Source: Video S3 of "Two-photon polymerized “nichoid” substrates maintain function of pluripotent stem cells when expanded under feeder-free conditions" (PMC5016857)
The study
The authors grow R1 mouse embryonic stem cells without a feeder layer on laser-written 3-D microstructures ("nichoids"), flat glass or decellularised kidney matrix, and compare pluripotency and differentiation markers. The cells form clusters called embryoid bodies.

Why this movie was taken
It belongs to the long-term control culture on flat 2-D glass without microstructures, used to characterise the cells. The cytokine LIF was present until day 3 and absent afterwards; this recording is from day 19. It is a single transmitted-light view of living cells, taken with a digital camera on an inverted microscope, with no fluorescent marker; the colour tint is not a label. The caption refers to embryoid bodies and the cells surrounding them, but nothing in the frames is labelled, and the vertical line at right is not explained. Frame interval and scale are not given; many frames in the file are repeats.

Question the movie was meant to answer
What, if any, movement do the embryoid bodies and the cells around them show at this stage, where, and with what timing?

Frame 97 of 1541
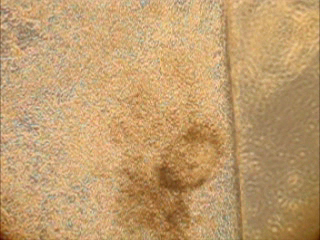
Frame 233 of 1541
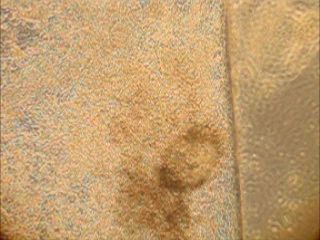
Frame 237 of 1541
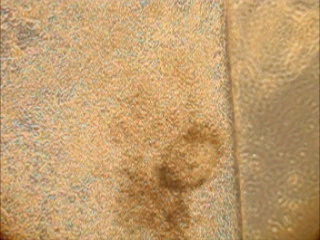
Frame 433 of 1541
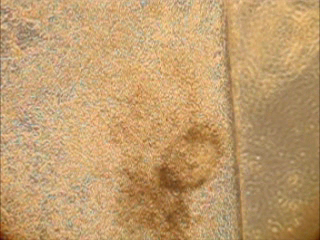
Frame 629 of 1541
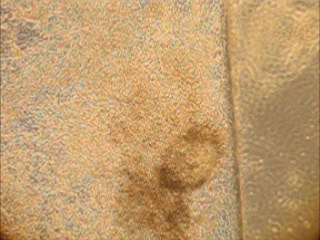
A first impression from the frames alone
Each long pause is shorter than two preceding intervals and follows a short one, a timing resembling Wenckebach exit block. The noted peaks give four long waits: about 81 (to frame 322), 75 (to 688), 87 (to 892) and 78 frames (to 1507). The intervals just before them are about 45, 42, 51 and 45 frames. Every pause falls short of twice the preceding interval, by about 9, 9, 15 and 12 frames, which is more than the three-frame sampling easily explains. A simple dropped beat from a regular pacemaker should give a pause close to double. In the three cases where a later interval was recorded, it is longer than the one before the pause (48 after 45, 66 after 42, 60 after 51). Established knowledge: in type I sinoatrial exit block the visible intervals tend to shorten before a pause that is less than two cycles. Inference: a small pacemaker group may drive the contractile group through a weak junction whose delay grows until one impulse fails. Overdrive suppression after a fast run, or ordinary pacemaker noise, are alternatives. Four pauses are few, and regression to the mean alone could make short intervals precede long ones.

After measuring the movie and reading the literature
Long pauses in a beating cell layer
Heart-like mouse cells on glass took four unusually long pauses between 28 beats; a steady pacemaker losing one beat at a time does not fit the timing, and irregular firing explains it most simply, though the order of intervals in this one recording is slightly unusual.

The decisive test, voltage or calcium imaging of the pacemaker, cannot be run on this movie. What follows concerns contraction timing in one culture.

The layer beside the embryoid body contracts 28 times, and the first reader timed it well. Automatic onsets give the same beats and the same four long waits of 81, 74, 86 and 77 frames at three thresholds. No area-wide twitch is hidden in any of the four, though isolated image blocks do fluctuate. All four pauses are shorter than the two preceding intervals together, and three of three testable ones are followed by an interval longer than the one before the pause.

The timing does not establish Wenckebach block. Falling short of double is what this broad spread of intervals gives: 26 of 26 intervals are below twice their predecessor, and shuffling gives it for every pause in 69% of trials. A steady driver losing one impulse per group also sets a floor under the conducted intervals. The three complete groups imply 46, 51 and 47 frames, and 7 of 19 conducted intervals lie more than 3 frames below their group's floor. One group of the three is compatible. The last run lengthens before its pause, 39, 39, 44, 44, whereas the model and the clinical criteria call for shortening.

Several measurements go against plain irregularity. The three ordering features together occur in 0.5% of shuffles, or 1.6% if three to six pauses are allowed; shortening within runs has P=0.017. In two further runs the pre-pause interval is within 0.8 frame of the shortest, too close to count against block. If two or three impulses are lost per group, the groups agree on about 41 frames, but shuffled series do nearly as well (P=0.095). All these tests were chosen after looking. The ordering fails at five or six pauses and in all four other movies, of which only one has comparable pauses, near 1.9 and 2.06 times the preceding interval.

Overdrive suppression predicts long waits after fast runs; no correlation appears here. I therefore hold irregular immature pacemaker firing at about 65%, block from an irregular driver or with several lost impulses at 15%, and the strict one-loss version at 3%.

The paper reports beating at 42 per minute and a nearly even trace in Fig. 5d, without pauses. Irregular beating in cultured heart-cell clusters is known (PMC8178324). Only the ordering around four pauses is left, and it needs a longer electrical recording.

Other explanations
1) Type I exit block, steady driver, one lost impulse per pause: about 3%. It needs every conducted interval to be at least the driver period. The three complete groups imply 45.8, 51.0 and 47.3 frames; conducted intervals below this by more than 3 frames are 2 of 6, 0 of 2 and 5 of 11, so 7 of 19 violate it and one group is compatible. The post-pause interval is the longest of its run in 1 of 3 post-pause runs (the two-interval one); the pre-pause interval is strictly shortest in 1 of 4 runs and within 0.8 frame of shortest in two more, which is below timing resolution; only the last run clearly lengthens, 39, 39.4, 44.1, 44.1.
2) Exit block with an irregular driver, or more than one lost impulse per group: about 15%; untested. Allowing 2, 2 and 3 lost cycles gives 40.7, 40.8 and 41.0 frames and post-pause beats align to a 40.9-frame clock, but shuffles do so too (P=0.095 over 36-52 frames; 0.041 only in a window of 39-44 picked afterwards); all beats together show no such clock (P=0.92).
3) Overdrive suppression: about 5%. Tested and not supported here: correlation of an interval with the mean of the preceding 1, 2, 3 or 5 is -0.02, 0.08, 0.11 and -0.05 (P at least 0.57). The last pause does follow five intervals of 39-44.
4) Type II block, exact doubling: about 2%; ratios 1.71-1.87, no interval quantum (P=0.32).
5) Missed beats or file artefact: under 1%. The remaining 10% is for causes not listed.

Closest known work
Nearest: PMC8178324 (opened by passages), interbeat intervals and CV from video of mouse primary and human ES-derived cardiomyocyte clusters, with interval fluctuation in clusters sometimes larger than in single cells. Same: irregular spontaneous beating measured from video. Different: no order-of-intervals or pause analysis in the passages read. PMC6773847 (opened by passages): beat rate variability in human ES and iPS embryoid bodies, CV 0.02-0.03, citing earlier murine ES work that I did not open; smaller variability, human cells. PMC12905712 (opened by passages): clinical sinoatrial Wenckebach criteria, a patient rather than a culture. PMC10915086 (opened by passages): stem-cell-derived pacemaker cultures on electrode arrays, citing Mandel 2012 on beat rate variability. PMC6981137 and PMC4337365: abstracts only. Left as new: only the ordering of intervals around four pauses in one movie.

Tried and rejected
Partial twitches in pauses: no area-wide event; isolated block peaks not interpreted. Interval quantum: P=0.32 main, 0.11 MOESM5, best fits at the edge of the scanned range. Steady clock in all onsets: best 20.4 frames, P=0.062; restricted to 36-52 frames P=0.92. Clock in post-pause beats: 40.9 frames, P=0.095. Overdrive: no correlation in the main movie; weak negative values in MOESM5 and MOESM4 (lowest P=0.091), positive in MOESM2. Initiation site: earliest-block estimate fell on low-contrast edge blocks and cannot locate a pacemaker. Similar wave maps before and after pauses partly reflect fixed image contrast. Seconds: 33 beats/min only if the file plays at 30 frames per second, not checked.

